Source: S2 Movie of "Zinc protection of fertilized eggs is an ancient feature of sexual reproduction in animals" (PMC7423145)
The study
The authors image and measure extracellular zinc around eggs of several animals, and test how added zinc affects fertilization and early development. The frog Xenopus laevis is the main model.

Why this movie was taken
It tests egg activation without sperm. X. laevis eggs are treated with 10 µM ionomycin, a calcium ionophore that raises cytosolic calcium, in MR/3 saline containing 50 µM FluoZin-3. FluoZin-3 is a cell-impermeant fluorescent zinc indicator, so green reports zinc outside the cells. Left: bright-field; right: FluoZin-3 (green), same field, with three eggs (dark discs) wholly or partly in view. Confocal microscope, 5× objective. The methods give one image every 3–5 s and, for the similar fertilization experiments, addition of the stimulus about 1 min after imaging began; the exact moment of ionomycin addition is not marked in the frames shown. Scale bar 750 µm. The caption says time stamps are in minutes; the printed clock runs from 00:00:00:00 to 00:00:01:05 in the frames shown, and how to read its fields is unsure.

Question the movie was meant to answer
Does the extracellular zinc signal or the bright-field appearance of the eggs change after ionomycin, and if so when and where?

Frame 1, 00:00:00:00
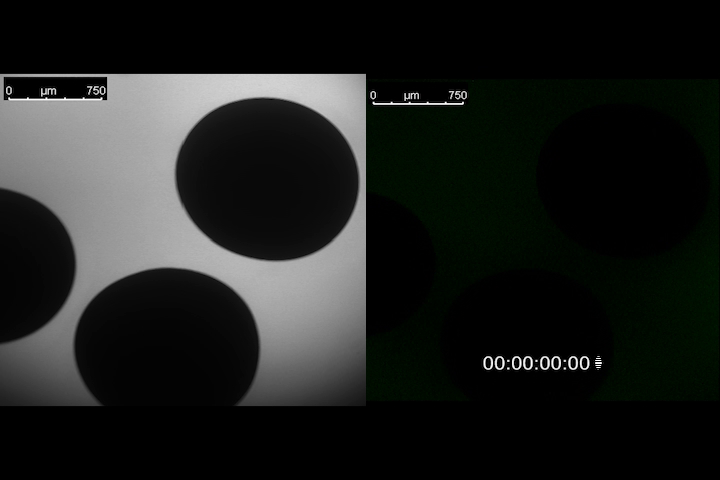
Three unfertilized Xenopus eggs, single cells more than a millimetre across, sit in a bath that reports zinc outside them. An egg of this kind normally waits in metaphase II until the sperm triggers a calcium wave. From other work, that calcium releases the meiotic arrest and drives cortical granules, docked just under the plasma membrane, to fuse and empty their contents. The secreted material lifts and hardens the vitelline envelope, helping to block further sperm. Cortical granules or similar vesicles are a plausible store of releasable zinc, since mammalian eggs eject zinc from cortical vesicles at activation. Ionomycin bypasses the sperm by raising cytosolic calcium directly, so the experiment asks whether calcium alone is enough to make the egg release zinc.

For now the eggs look quiescent. FluoZin-3 gives only a faint, even signal in the saline, with no bright rim or plume at any egg, so no local zinc release is detectable. The egg interiors stay dark because the indicator cannot enter, and yolk and pigment also block light, so any release should show best around the margins. In bright-field each egg has a smooth edge with no visible gap beneath a raised envelope, consistent with cortical granules that have not yet discharged.

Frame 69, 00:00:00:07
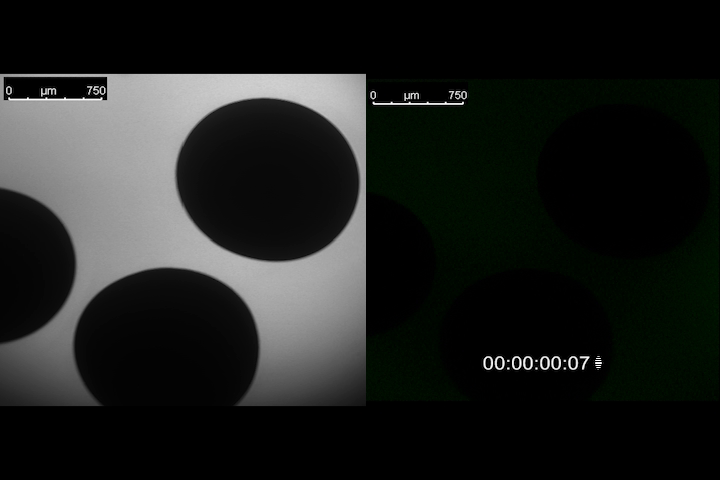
The eggs remain quiescent, with no visible sign of activation over this interval. FluoZin-3 stays at the same faint, even level in the saline right up to each egg's margin, so none of the three is releasing detectable zinc. Their outlines hold steady too, with no lifting envelope or change in shape to suggest that cortical granules have discharged.

This gives a stable baseline: the eggs are not steadily leaking enough zinc to build up a halo, and handling has not visibly set them off. Frog eggs can be activated by a simple prick, so that matters for reading any later signal as a response to ionomycin. The ionophore has probably not been added yet, if the timing follows the fertilization experiments. It could also be present but still diffusing through the jelly or raising calcium below the level needed for exocytosis, and these frames cannot separate those possibilities.

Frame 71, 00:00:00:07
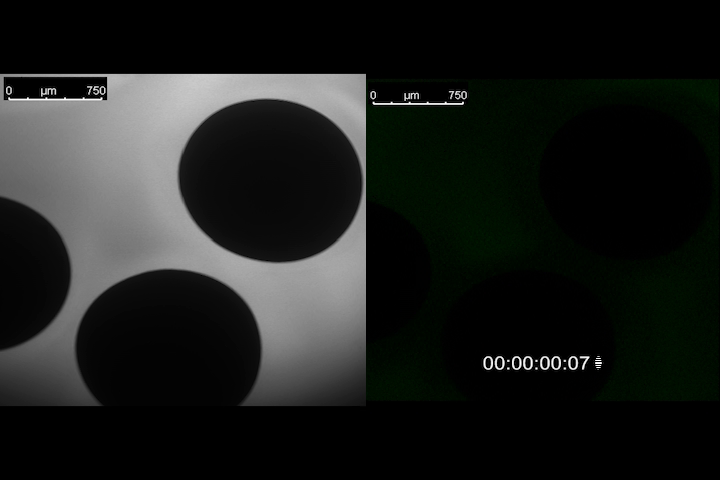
The eggs have been jostled but have not visibly activated: fluid has probably just been added to the bath, and this is the best candidate so far for ionomycin delivery. The egg at the edge of the field shifts by several tens of micrometres while the other two move less and in a different direction, which fits flow around loose eggs better than a shift of the whole stage. Soft shadows now cross the bright-field background, as expected if the liquid surface is disturbed.

FluoZin-3 becomes slightly patchy in the open saline between the eggs, but no rim brightens. Uneven mixing or changed illumination explains that better than secretion, which should begin at an egg's surface. The egg margins also stay smooth, with no lifted envelope. If ionomycin has arrived, it must still cross the jelly and envelope, enter the membranes and raise calcium enough to trigger exocytosis, so a delay would be expected.

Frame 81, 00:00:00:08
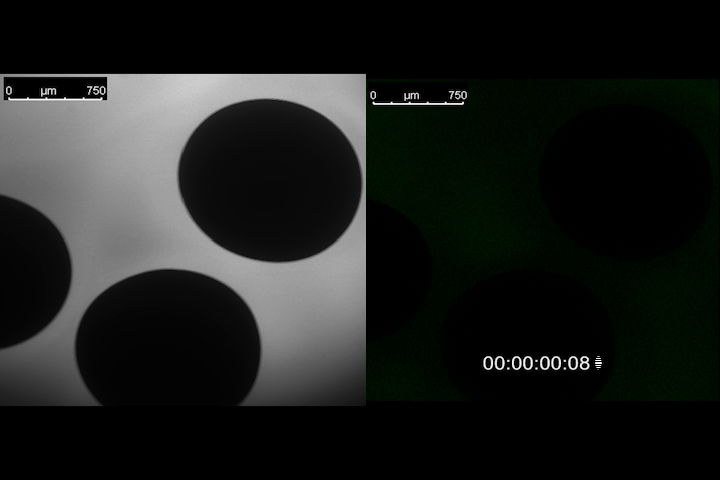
The eggs still show no sign of activation, and the bath around them appears to be settling after the disturbance. The partly visible egg drifts by roughly 20 µm while the other two barely move. It keeps its smooth outline, so the loose egg is probably being carried by residual flow rather than contracting or changing shape.

FluoZin-3 brightens at none of the margins, and the faint patch in the saline between the eggs is, if anything, weaker and more diffuse. That supports uneven mixing or illumination over zinc secretion, because a secreting egg should feed a signal that is strongest at its own surface. No envelope has visibly lifted.

If ionomycin is already in the bath, the eggs are still in the lag before any detectable exocytosis. Calcium could be rising inside them unseen, since this indicator reports only zinc outside the cell.

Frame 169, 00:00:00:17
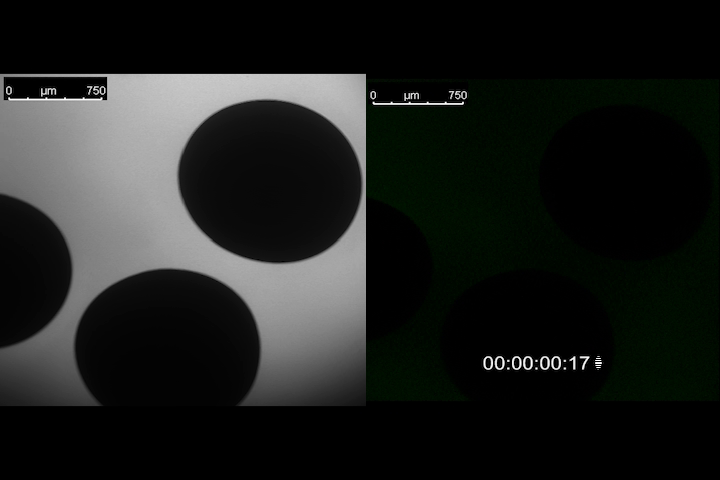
The eggs remain unactivated by both readouts while the bath around them settles. FluoZin-3 gives no bright rim or surface-hugging halo at any margin, and the outlines keep their shape with no visibly lifted envelope, so there is still no sign of cortical granule discharge. The partly visible egg has almost stopped drifting, as expected for a loose cell once the flow dies down.

The faint FluoZin-3 patch between the eggs overlapped the bright-field shadow. It is lost by about clock 12, while the shadow lightens more slowly. The indicator brightened where transmitted light dropped, which favours a parcel of unmixed fluid over a change in illumination. A second weak pool, only about a fifth above the starting level, lingers along the upper margin of the partly visible egg. It appeared with the disturbance and does not sharpen toward the egg surface, so it is probably delivered or displaced fluid rather than secretion.

If that fluid carried ionomycin, the drug is probably now spreading through the jelly towards the plasma membranes, perhaps reaching the partly visible egg first. The continued quiet would then be a lag while cytosolic calcium rises unseen to the level needed for exocytosis, but these frames cannot show that the drug has arrived.

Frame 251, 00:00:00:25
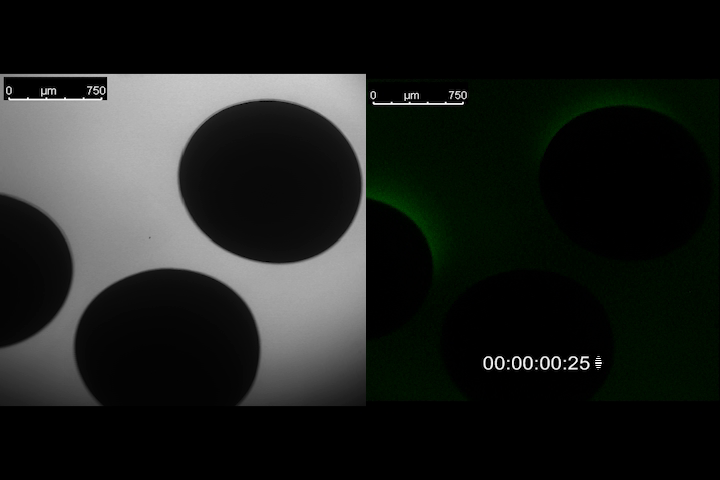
Two of the eggs now release zinc, the first clear sign of activation. FluoZin-3 brightens from about clock 18 along the upper margin of the partly visible egg, where the weak pool of disturbed fluid had lingered. The signal strengthens and extends down that egg's side, while the fully visible egg lights up at its upper margin from about clock 20. The third egg stays quiet. Each halo is brightest at the egg surface and fades over roughly 100–200 µm, as expected for zinc leaving the egg and diffusing outward.

Release does not start at a point: on the fully visible egg about 700 µm of margin lights up almost together, and only then does the signal extend along the flanks. Calcium-driven exocytosis probably begins wherever ionomycin first raises calcium enough, so a broad start on the same-facing side of both eggs favours drug arriving from that direction, though shared egg orientation or flow could contribute. The roughly ten-unit gap after the disturbance fits the suspected delivery and lag.

In bright-field, a faint paler fringe at the same margins by clock 25 might be early envelope lifting, but it is too slight to be sure.

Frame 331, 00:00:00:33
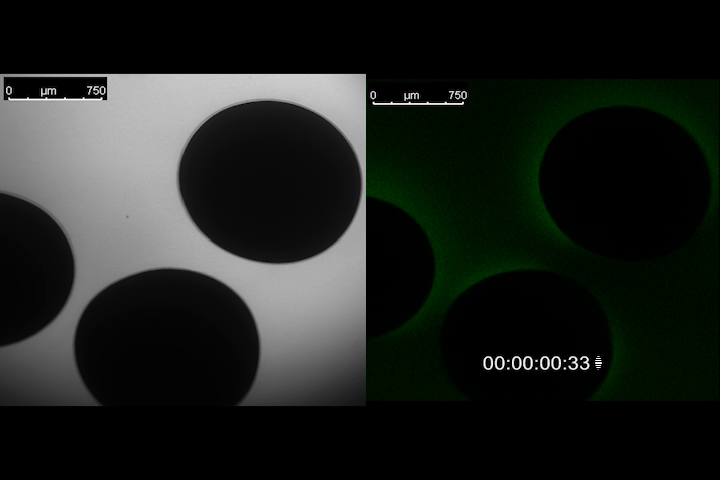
All three eggs are now releasing zinc, and release is travelling around each cortex rather than staying where it began. The third egg joins at about clock 26–28: FluoZin-3 brightens along its upper margin, strongest on the shoulder facing the partly visible egg. From about clock 30–31 the same egg also lights up on its far flank, while the shoulder between, facing the fully visible egg, is still dark. Release therefore has two separate starting sites in the visible outline of this egg, rather than one front running down to the far flank. The signal peaks at the egg's own surface at both sites, which favours its own secretion over zinc drifting from a neighbour. Two sites are easy to explain if ionomycin reaches threshold at more than one place, though a front arriving from outside the imaged section could look the same.

On the fully visible egg, the rim signal advances down the side facing the other eggs, and a weaker one appears on the opposite flank. The partly visible egg now glows lower down, while its early bright rim dims and broadens. That pattern fits a brief burst at each site, probably cortical granules emptying as calcium rises locally, followed by diffusion of the zinc.

The pale fringe on the upper margins of the first two eggs is slightly clearer, strengthening the case for envelope lifting behind the release front.

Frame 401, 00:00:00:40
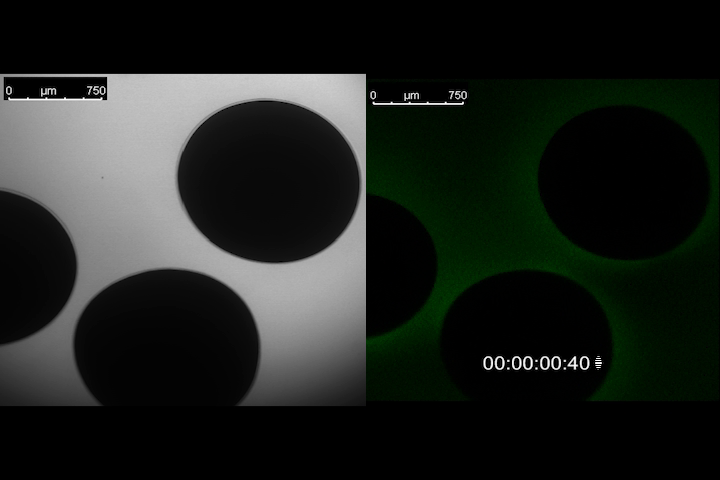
The zinc release front has now crossed most of the fully visible egg's outline and is reaching the side opposite where it began. FluoZin-3 brightens down that egg's inner lower flank at about clock 32–36, then along its underside by clock 37–40, with a fainter signal on the other lower flank, so two arms converge. Its upper rim meanwhile fades and broadens, supporting a brief discharge at each site. On the third egg, release spreads toward the still-dark shoulder from both sides, and the two fronts meet there, opposite the fully visible egg, at about clock 38. Its other arm creeps down the flank beside the partly visible egg, whose own underside now releases too.

Spread of this kind fits cortical calcium waves, but ionomycin reaching successive surfaces could also produce it. Two fronts closing on a gap in one egg sit easily with either, and rule out only a single sweep from one site within the imaged outline. The eggs' halos now merge into a diffuse glow between them, probably because zinc diffuses away faster than the waning secretion renews the gradients.

The pale fringe widens on the first two eggs' upper margins and becomes just detectable on the third egg's. Its appearance behind zinc release favours envelope lifting as cortical granule contents swell the space beneath.

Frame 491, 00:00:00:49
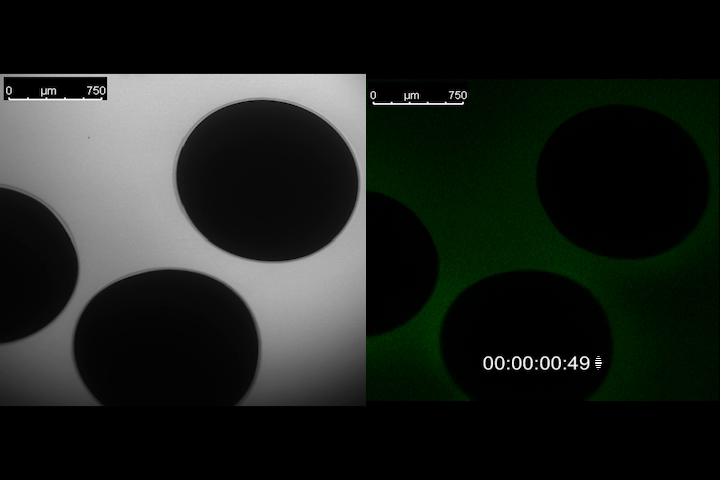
The zinc burst is ending while the egg and its fertilization envelope separate further. FluoZin-3 still marks the fully visible egg's underside around clock 41–44, then dims there. The third egg's far flank, which released earlier, is already blurring; the last margin to brighten is its lower flank beside and below the partly visible egg, at about clock 42–49. That late rise is weak and sits next to the brightest pool of zinc, so it mixes late secretion with zinc spreading in. By clock 49 a diffuse glow fills the saline between the eggs, with little remaining gradient at most surfaces. No spent rim shows a second sharp rise, which fits each cortical patch releasing its available zinc once, though weak continuing secretion could be hidden. Diffusion probably disperses the zinc, helped by slow bath flow that carries a speck several hundred micrometres.

The fully visible egg's pale fringe widens to roughly 25–30 µm along its upper margin and the flank facing the partly visible egg, but stays thin underneath, where zinc came out last. The other two eggs' upper fringes also widen. This lag is expected if released cortical granule material draws in water and swells the perivitelline space, a slower process than exocytosis itself. Much of the new width comes from the egg surface drawing slightly inward, because the envelope itself hardly moves outward.

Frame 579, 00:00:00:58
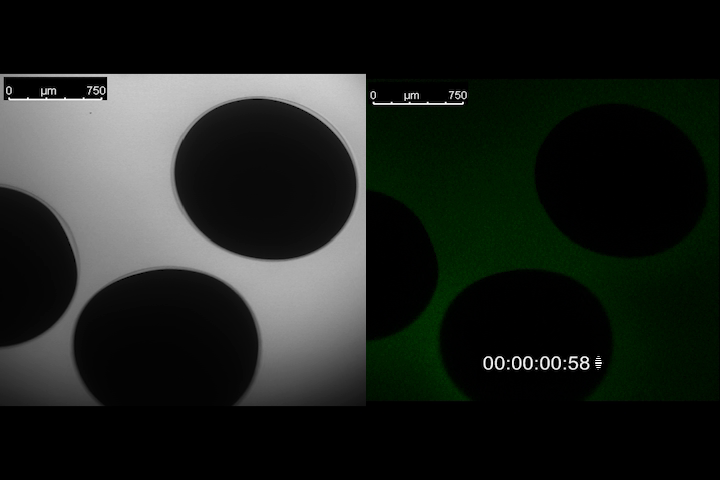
The eggs begin to change shape inside their envelopes as the zinc burst ends. On the fully visible egg's upper outer shoulder a thin crescent grows to roughly 30–40 µm, but the envelope is not rising there: it holds its distance from the egg's centre to within about 5 µm while the egg surface beneath flattens and draws back by about 20 µm. The partly visible egg does the same more plainly. Its flank facing the gap pulls in by about 20 µm and its lower side bulges by about 40 µm, leaving a wider space along the flattened part. The third egg's gap widens more modestly. Cortical contraction is one explanation, since calcium triggers it in activated frog eggs (PMC4227238). An egg freed from its envelope may also roll, showing a different profile, and the fully visible egg's long axis does turn by several degrees as it drifts about 20 µm. Cortical granule material has probably made the space that allows either.

FluoZin-3 loses its remaining contrast beneath the fully visible egg, and the darker saline beside the third egg partly fills in. Zinc already released is therefore probably spreading and diluting. No margin shows a second front. The field's total signal still creeps up by a few per cent, so a little late secretion or inflow from outside the view cannot be excluded.

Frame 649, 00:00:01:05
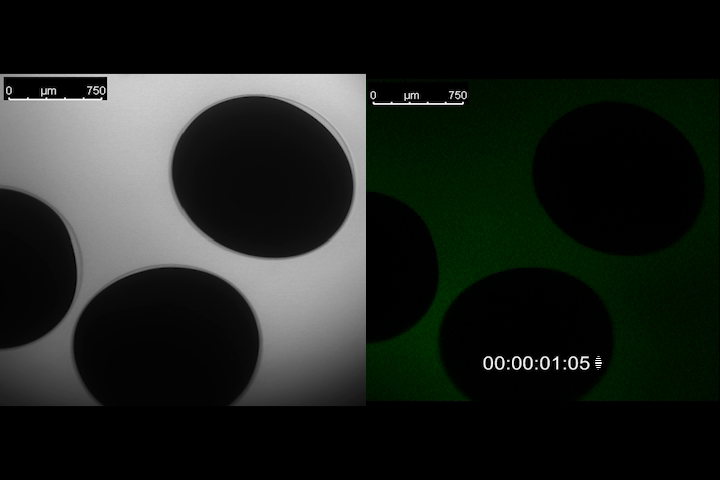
The eggs have largely finished their zinc release, and they keep drawing away from their envelopes. On the fully visible egg the envelope is now a distinct thin line arched over the upper outer shoulder, with a clear crescent of roughly 50 µm beneath it. The line stays at an almost constant distance from the egg's centre, while the egg surface under it retreats another 10 µm or so and looks straightened. The crescent therefore grows by change in the egg's shape more than by further lifting or by its drift of about 25–30 µm, which carries egg and envelope together. The egg's outline has become slightly longer and narrower and keeps turning. The partly visible egg's facing flank also stays flattened while its lower side bulges further. Cortical contraction, rolling of a freed egg, or both could do this, and a side view would be needed to tell them apart.

FluoZin-3 shows no bright rim or second front. The glow between the eggs becomes a little more even and its total hardly rises, as expected when released zinc disperses with little replenishment.

Both readouts thus change without sperm: a brief zinc burst sweeps each egg's margin, then egg and envelope separate. This supports calcium-triggered cortical granule exocytosis as the common cause, although neither calcium nor granules are imaged.

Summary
An unfertilized frog egg is known to wait in metaphase II for a calcium rise that triggers cortical granule exocytosis. Here ionomycin replaces the sperm. At clock 00–07 all three eggs are quiet. A bath disturbance at 07 probably marks drug addition. From about 18, zinc leaves the upper margin of the partly visible egg, then the fully visible egg (about 20) and the third (26–28), which also starts separately on its far flank (30–31). Release spreads around each margin while the first sites dim; the arms close on the fully visible egg's underside at about 40 and on the third egg's remaining dark shoulder at about 38. By 49 the halos have merged into a diffuse glow, which rises only slightly to 1:05 without a second burst. Separation of egg and envelope is slower: a pale fringe is suspected at 25, clear by 49, and a crescent of roughly 50 µm at 1:05. After 49 that crescent grows mainly because the egg surface flattens and withdraws beneath an almost stationary envelope. Calcium-driven exocytosis probably supplies both the zinc and the material that opens the perivitelline space, but neither calcium nor granules were imaged.

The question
Yes, both readouts change, and the movie answers when and where partly. The zinc signal is flat at 00–17 apart from weak patches of disturbed fluid, hugs two upper margins at 25, circles the eggs by 33–44 and is diffuse at 49. Bright-field shows smooth margins at 08, a fringe at 49 and a separated envelope at 1:05, first and widest on the upper sides. Onset follows the disturbance by about ten clock units. Each unit brings one new image, so at the stated 3–5 s per image a unit is probably 3–5 s and this lag about 30–50 s; the addition itself is unmarked. This movie has no vehicle control. A companion movie gives a chelator control with sperm instead: with TPEN no FluoZin-3 halo appears although the envelope separates, which supports the signal being zinc.

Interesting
1. *Release starts broadly and at more than one site.* On the fully visible egg about 700 µm of margin lights almost together, and the third egg shows two starts that converge. In the companion fertilization movie each egg instead starts at a point and the front moves about 1° of outline per second, roughly 12 µm/s for an egg this size, close to the reported calcium wave (about 10 µm/s, PMC4227238). Here it moves 8–10° per image, about 20–40 µm/s if images are 3–5 s apart. Drug arriving over the surface explains this better than one self-propagating wave. Pattern: confident; speed and cause: moderate. Test: image calcium and zinc together, with ionomycin applied from different sides or by local puff.

2. *Each site releases once.* Margins brighten, fade and show no second front, suggesting a limited releasable pool. Moderately confident, since pooled zinc could hide weak release. Test: a second ionomycin dose in fresh indicator, with granule imaging.

3. *The egg changes shape inside its envelope.* From about 49 the fully visible egg's outer shoulder retreats by about 30 µm and its outline narrows, and the partly visible egg flattens on one flank and bulges below. Similar flattening follows sperm in the TPEN movie, so it is not special to ionomycin or dependent on the zinc signal. Deformation: confident; contraction versus rolling: unsure. Test: side-view imaging with labelled envelope and cortex, with and without actomyosin inhibitors.

